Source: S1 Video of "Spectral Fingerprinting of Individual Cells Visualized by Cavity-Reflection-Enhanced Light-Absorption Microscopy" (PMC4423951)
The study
The authors build a microscope (CREAM) that places a thin sample between two highly reflective mirrors, so that light crosses it many times and weak absorption is enhanced. The sample is scanned through a focused spot about 15 µm wide, and a spectrum is recorded at each position.

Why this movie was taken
It is the live-cell test of the method; most other cell samples in the paper were fixed. Wild-type Dictyostelium discoideum (AX-2), unlabelled, were starved for 5 h, then suspended in a sealed glass chamber 100 µm thick at 22°C. Single panel. Pseudo-colour merges averaged signal from three bands: blue 450-500 nm, green 500-550 nm, red 550-600 nm. In the paper's cell images the signal is blank/sample intensity, so brighter means less light transmitted (absorption, with some scattering); it is not fluorescence. One image every 10 min, 20 frames, clock in hours:minutes from 00:00 to 03:10. Scale bar 100 µm. Resolution is too low for structures inside cells.

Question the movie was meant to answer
How do living, light-sensitive cells behave while being imaged repeatedly with this microscope, and is there any sign that the light harms them?

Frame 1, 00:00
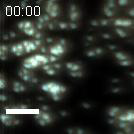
These are Dictyostelium amoebae, soil cells that live singly while food lasts and gather into a multicellular body when it runs out. From other work, about 5 h of starvation switches on the aggregation programme: cells make and relay pulses of cAMP, sense them through the receptor cAR1, and crawl up the gradient by actin-driven pseudopods. The adhesion proteins DdCAD-1 and csA hold the early, loosely packed groups together (PMC3316131); TgrC1, with its partner TgrB1, is made only from the mound stage on (PMC4404348). Nothing is labelled, so the signal is light the cells themselves remove, probably through haem proteins and flavins plus scattering. Those same pigments could make the cells light-sensitive, because excited flavins and porphyrins generate reactive oxygen. The test is whether repeatedly scanned cells keep crawling and assembling, or instead stall, fall apart or lyse.

At the start the population is only partly gathered. Single amoebae and pairs lie scattered, blurred to somewhat more than their real size by the 15 µm spot, among irregular clumps up to roughly 70 µm long. The clumps give the strongest signal, probably because cells there are packed or stacked in the light path. Some may be early aggregates, but sticky cells also clump in suspension or on settling, and no organised stream or single centre is evident. One frame cannot show motility or viability.

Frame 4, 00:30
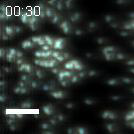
The amoebae are crawling and continually changing neighbours, so repeated scanning has not stopped their motility. The thick clumps loosen within the first 10 min into a branched network of cells. By 20 min this gives way to a curved chain, and by 30 min to short rows and small groups around the same region. Such head-to-tail files are what cAMP-relaying cells form in other Dictyostelium work, so early, unstable streaming is likely here. Ten-minute sampling skips whole cAMP pulses, which typically recur every 6 min or so, and movement during the scan may distort the rows.

The initial clumps therefore were not committed mounds; they were probably loosely adherent cells. Their signal falls as they spread, as expected if fewer cells overlap in the light path, though pigment bleaching is not excluded.

Not everything moves: one isolated cell barely shifts, and a faint spot strongest in the 450-500 nm band stays where a clump dispersed, perhaps residue or a dead cell. No widespread rounding or lysis is apparent, but sublethal damage would not show.

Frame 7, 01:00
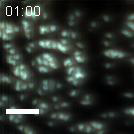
The amoebae keep joining and separating: they can assemble a stream but have not yet committed to one centre. By 00:40 the short rows have merged into a continuous arch roughly 140 µm across. Ten minutes later it has broken into dense clumps, and by 01:00 the same region holds a file about 80 µm long beside a rounded group whose cells are resolvable again. The ring-like group to its right becomes a file by 00:40 and stays elongated, so some contacts last longer. Probably local cAMP sources compete or shift while adhesion is still too weak to hold cells through changes of direction; light stress could also destabilise streams, and there is no unexposed control here. The population as a whole has no steady direction yet: cells exchange neighbours with almost no net displacement along the field's width.

The strong signal returned when cells packed into the arch and clumps, so cell overlap explains the earlier dimming better than bleaching does. The isolated cell that had barely shifted has now moved, and by 01:00 it cannot be told from a neighbour. The persistent spot stays put, with a faint, featureless patch about 25 µm wide beside it that was already weakly visible at 00:30. It is too faint to call a swollen or dying cell. Most cells still move, without widespread lysis.

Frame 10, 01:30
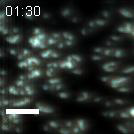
The amoebae go through another round of gathering and partial dispersal, but now the whole population also begins to move one way. Between 01:00 and 01:30 the cell pattern shifts by about 30 µm toward the more crowded left-hand side, and new cells come in from the opposite edge, where the signal rises again. The persistent spot does not move with them, which argues against drift of the stage. A shared cAMP source beyond the field could guide this. So could oxygen: confined Dictyostelium, starved cells included, migrate collectively up oxygen gradients (PMC8650612), and this chamber is sealed. Slow flow carrying loosely attached cells is not excluded.

Within that shift, the file and rounded group in the main cluster merge by 01:10 into a broad, branched mass. It splits into dense bands by 01:20 and smaller groups with single cells between them by 01:30. Crawling at about 8 µm/min, as measured for Dictyostelium in other work (PMC4917115), could rearrange the cells this much between images. Local cAMP sources with still-weak adhesion remain a likely cause of the regrouping, though light stress could contribute. The right-hand file lengthens to over 100 µm at 01:10, contracts into a group, then gives way to scattered cells and short clusters.

The patch beside the spot fades among arriving cells, which is too weak a change to show a cell breaking down. Elsewhere motility persists, with no spreading lysis.

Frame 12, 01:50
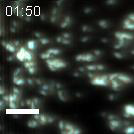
The amoebae gather again into fewer, denser groups while the population keeps moving toward its crowded left-hand side, by roughly 27 µm in 20 min. By 01:40 the scattered cells left of centre have lined up into files, one leading about 130 µm to a small dense clump. Ten minutes later that clump is in nearly the same place but has grown to about 45 µm, and the file is gone. Its cells probably crawled in, as in cAMP-guided streaming, though some may have joined the adjacent group, where a short file has become a compact mass. Stronger signal with fewer single cells nearby fits packing or stacking.

On the right, where cells have kept arriving from outside the field, clusters form a slanted stream over 100 µm long, then a more level band of similar length, so this group remains unstable. The common direction could reflect a cAMP source out of view or an oxygen gradient in the sealed chamber; neither is measured. Whether the left centre lasts is undecided.

The faint patch is visible beside the persistent spot at both times, so its fading at 01:30 was probably masking by cells rather than a loss. Renewed assembly argues against a general loss of motility from light, but not against subtler harm.

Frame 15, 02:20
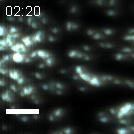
The amoebae now appear to hold one centre: the dense clump on the left stays in nearly the same place from 01:50 to 02:10, where earlier groups dispersed within 10-20 min, and shifts only about 15 µm farther left by 02:20. It is then a compact round body about 30 µm across with the strongest signal in view. It probably tightened and stacked into a small early mound, though it may also have shed cells to the clusters just above. Cells crowd into this side of the field, where the signal has almost doubled since 01:50.

The group to its right moves 30-35 µm the same way and draws out into an arched file ending near the clump. Other groups across the field move leftward too, so this approach need not be chemotaxis to that clump; it may follow a wider cue, such as cAMP from beyond the field or oxygen. Stronger cell-cell adhesion may help the clump persist, but is not measured.

The central-right band condenses by 02:10, then extends into a stream over 150 µm long, thick at its leading left end with a thin tail behind. The lower-right clump also persists while changing shape.

The stationary spot and faint patch remain. Continued assembly without widespread lysis argues against strong light damage.

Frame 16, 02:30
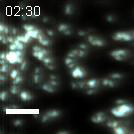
The left centre gains contact with its neighbours: the separate clusters above it have joined into a continuous, bent stream roughly 120 µm long that runs down to the mound. The mound remains the strongest absorber, somewhat broader and with cells packed against its right flank, so it may have gained cells. It also shifts about 15 µm leftward, in step with most of the field, so it is not anchored but travels with the population. Strengthening adhesion and cAMP relay would explain the joining, though neither is measured.

The arched file beside it lags: it stays about where it was, now slanted and separated from the mound by a clear gap, so its earlier approach was not commitment to that centre.

The central-right stream has broken into clumps. The densest, about 30 µm farther left than the stream's centre had been, sits at the end of a curved file of resolvable cells, perhaps a competing centre. The lower-right clump persists and moves the same way by about 10 µm. Such unequal shifts fit crawling groups better than a rigid drift of the sample.

Cells lie over the stationary spot, so it cannot be read here. Streams still form after 2.5 h of scanning, without widespread lysis.

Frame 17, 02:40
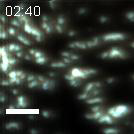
The left centre loses its stream and moves to the edge of the field. The continuous file that reached the mound has broken into a short dense segment, a thinner file and small groups separated by gaps. The mound has shifted about 25 µm farther left and now appears as a narrow body about 70 µm long against the field's edge. Part of it is probably already out of view, so whether it took in the stream's cells cannot be judged. Weak adhesion in turning cells, or a shift in the local cAMP signal, could have broken the stream.

The central clump stays in place with a stronger signal, which suggests tighter packing or stacking, and a tapered file now trails from its right side, the side cells have been coming from. The curved file above it has separated, so recruitment is unproven. At the upper right, a file moves about 30 µm leftward within the 10 min, so groups advance at different speeds. Below, loose groups form a broken chain toward the persistent lower-right clump.

The stationary spot and faint patch are distinct again, unmoved while groups pass by. Most cells remain motile, without widespread lysis.

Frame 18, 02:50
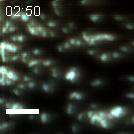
The population continues leftward, by nearly 20 µm in 10 min, while cells in the lower right gather more tightly. The loose groups that lay between the central and lower-right clumps are mostly gone, and a broad mass of packed cells about 60 µm across now abuts the lower-right clump, which shifts less than 10 µm and looks rounder. The cells probably crawled there, as a local cAMP source would cause, although ten-minute gaps prevent tracing individuals.

The central clump remains dense, roughly 35 µm across, and moves nearly 20 µm leftward as an isolated group without its tail. It may have absorbed those cells or left them behind.

At the left edge an angular, two-armed band and a separate dense group stand where the elongated mound was. Because everything there has been moving outward, the mound may have left the field rather than dispersed, and these may be groups that followed it; the movie cannot tell. At the upper right, cells form a bent file nearly 100 µm long, about 50 µm farther left than the file seen 10 min earlier, while the cluster beneath disperses into single cells. The stationary spot remains, so these are movements of cells relative to a fixed mark. Motility survives, without widespread lysis.

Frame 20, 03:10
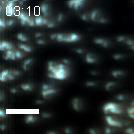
The central clump travels on as a group while the lower-right centre loosens. At 03:00 the central clump stretches, and by 03:10 it has moved about 35 µm toward the left-hand groups, at nearly 2 µm/min, and broadened to almost 60 µm around a strongly absorbing core. It may have taken in cells, or simply spread. A bent file ahead of it at 03:00 is gone by 03:10, when only small groups lie farther left and a dark gap still separates them from the clump, so that file more likely broke up or moved on than joined it.

At the lower right, the broad mass breaks into separate groups by 03:00, and the dense clump becomes two curved bands by 03:10. The upper-right file thickens, then shortens, advancing about 85 µm leftward in 20 min. The left side, crowded at 02:30, has thinned and few cells follow on the right, as if much of the population has passed through; lower overall signal may add to that impression.

Groups move at different speeds and change shape, so this is not rigid drift of the sample. After 190 min the amoebae still move and regroup without widespread lysis, which argues against acute light damage. No durable mound forms in view, however, and without an unexposed control, subtler harm or the sealed chamber's effect on development remains possible.

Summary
Starved Dictyostelium amoebae normally relay cAMP pulses, crawl up the gradient, and join into streams and mounds as adhesion strengthens. None of these signals was measured here; the movie shows only cell positions and light loss. At 00:00 single cells lay among loose clumps, which dispersed into short files by 00:30. The cells formed an arch at 00:40, broke it up by 01:00, and merged and split again by 01:30. From about 01:00 the whole population also moved toward the left-hand side, by roughly 150 µm in 130 min, about 1 µm/min, while a stationary spot stayed put. Cells entered from the right, and from 01:40 they gathered into denser groups. A compact left-hand clump lasted until 02:20, met a stream at 02:30, and reached the field's edge at 02:40 as that stream broke; by 02:50 it had left the field or come apart. The central group travelled leftward and by 03:10 had broadened around a dense core, while the lower-right group loosened. The cells thus kept regrouping on the move, without forming a durable mound in view.

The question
The movie answers this partly. The living amoebae keep moving, changing neighbours and forming streams for 190 min of repeated imaging, as 00:00-01:30 and 02:20-03:10 show. I see no widespread rounding, lysis or halt in movement, and coordinated travel is still going on at the end, which argues against acute light damage. Dense groups still form at 02:20-02:40, so development-like behaviour continues. The movie cannot exclude subtler harm: one image every 10 min hides speed and cAMP-wave timing, structures inside cells are unresolved, and no unexposed control is shown. The failure to settle into mounds could reflect light, the sealed chamber, low cell number, too little time, or a gathering point outside the field.

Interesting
First, the population moves in one direction from about 01:00 (01:00-03:10), at all heights in the field but at unequal speeds: about 85 µm in the last 20 min for the upper-right file and much less for the lower-right clump. A cAMP centre beyond the field could draw the cells. So could oxygen: in other work, confined aggregates of starved cells first loosened, then moved collectively up an oxygen gradient within 30-40 min (PMC8650612). I am confident of the shift; unequal speeds and the stationary spot argue against stage drift, but slow flow is not excluded. A wider field, beads as flow markers, a cAMP reporter and an oxygen-permeable chamber would decide.

Second, groups repeatedly assemble and disperse (00:40-01:30, 02:30-02:50). Competing cAMP centres or weak adhesion could cause this. I am confident of the rearrangement, but not of its cause. A cAMP reporter, mutants lacking DdCAD-1 or csA, the adhesion proteins of this stage (PMC3316131), and graded-light and unexposed controls would separate these explanations.

Third, a stationary spot strongest at 450-500 nm is recognisable from 00:10 to 02:50, with a faint patch often visible beside it from 00:30. These could be a dead cell and residue, or simply debris on the mirror; passing cells explain the patch's apparent comings and goings. I am confident the spot persists, but unsure what it is. Its full spectrum, a viability dye and higher-resolution imaging would help.

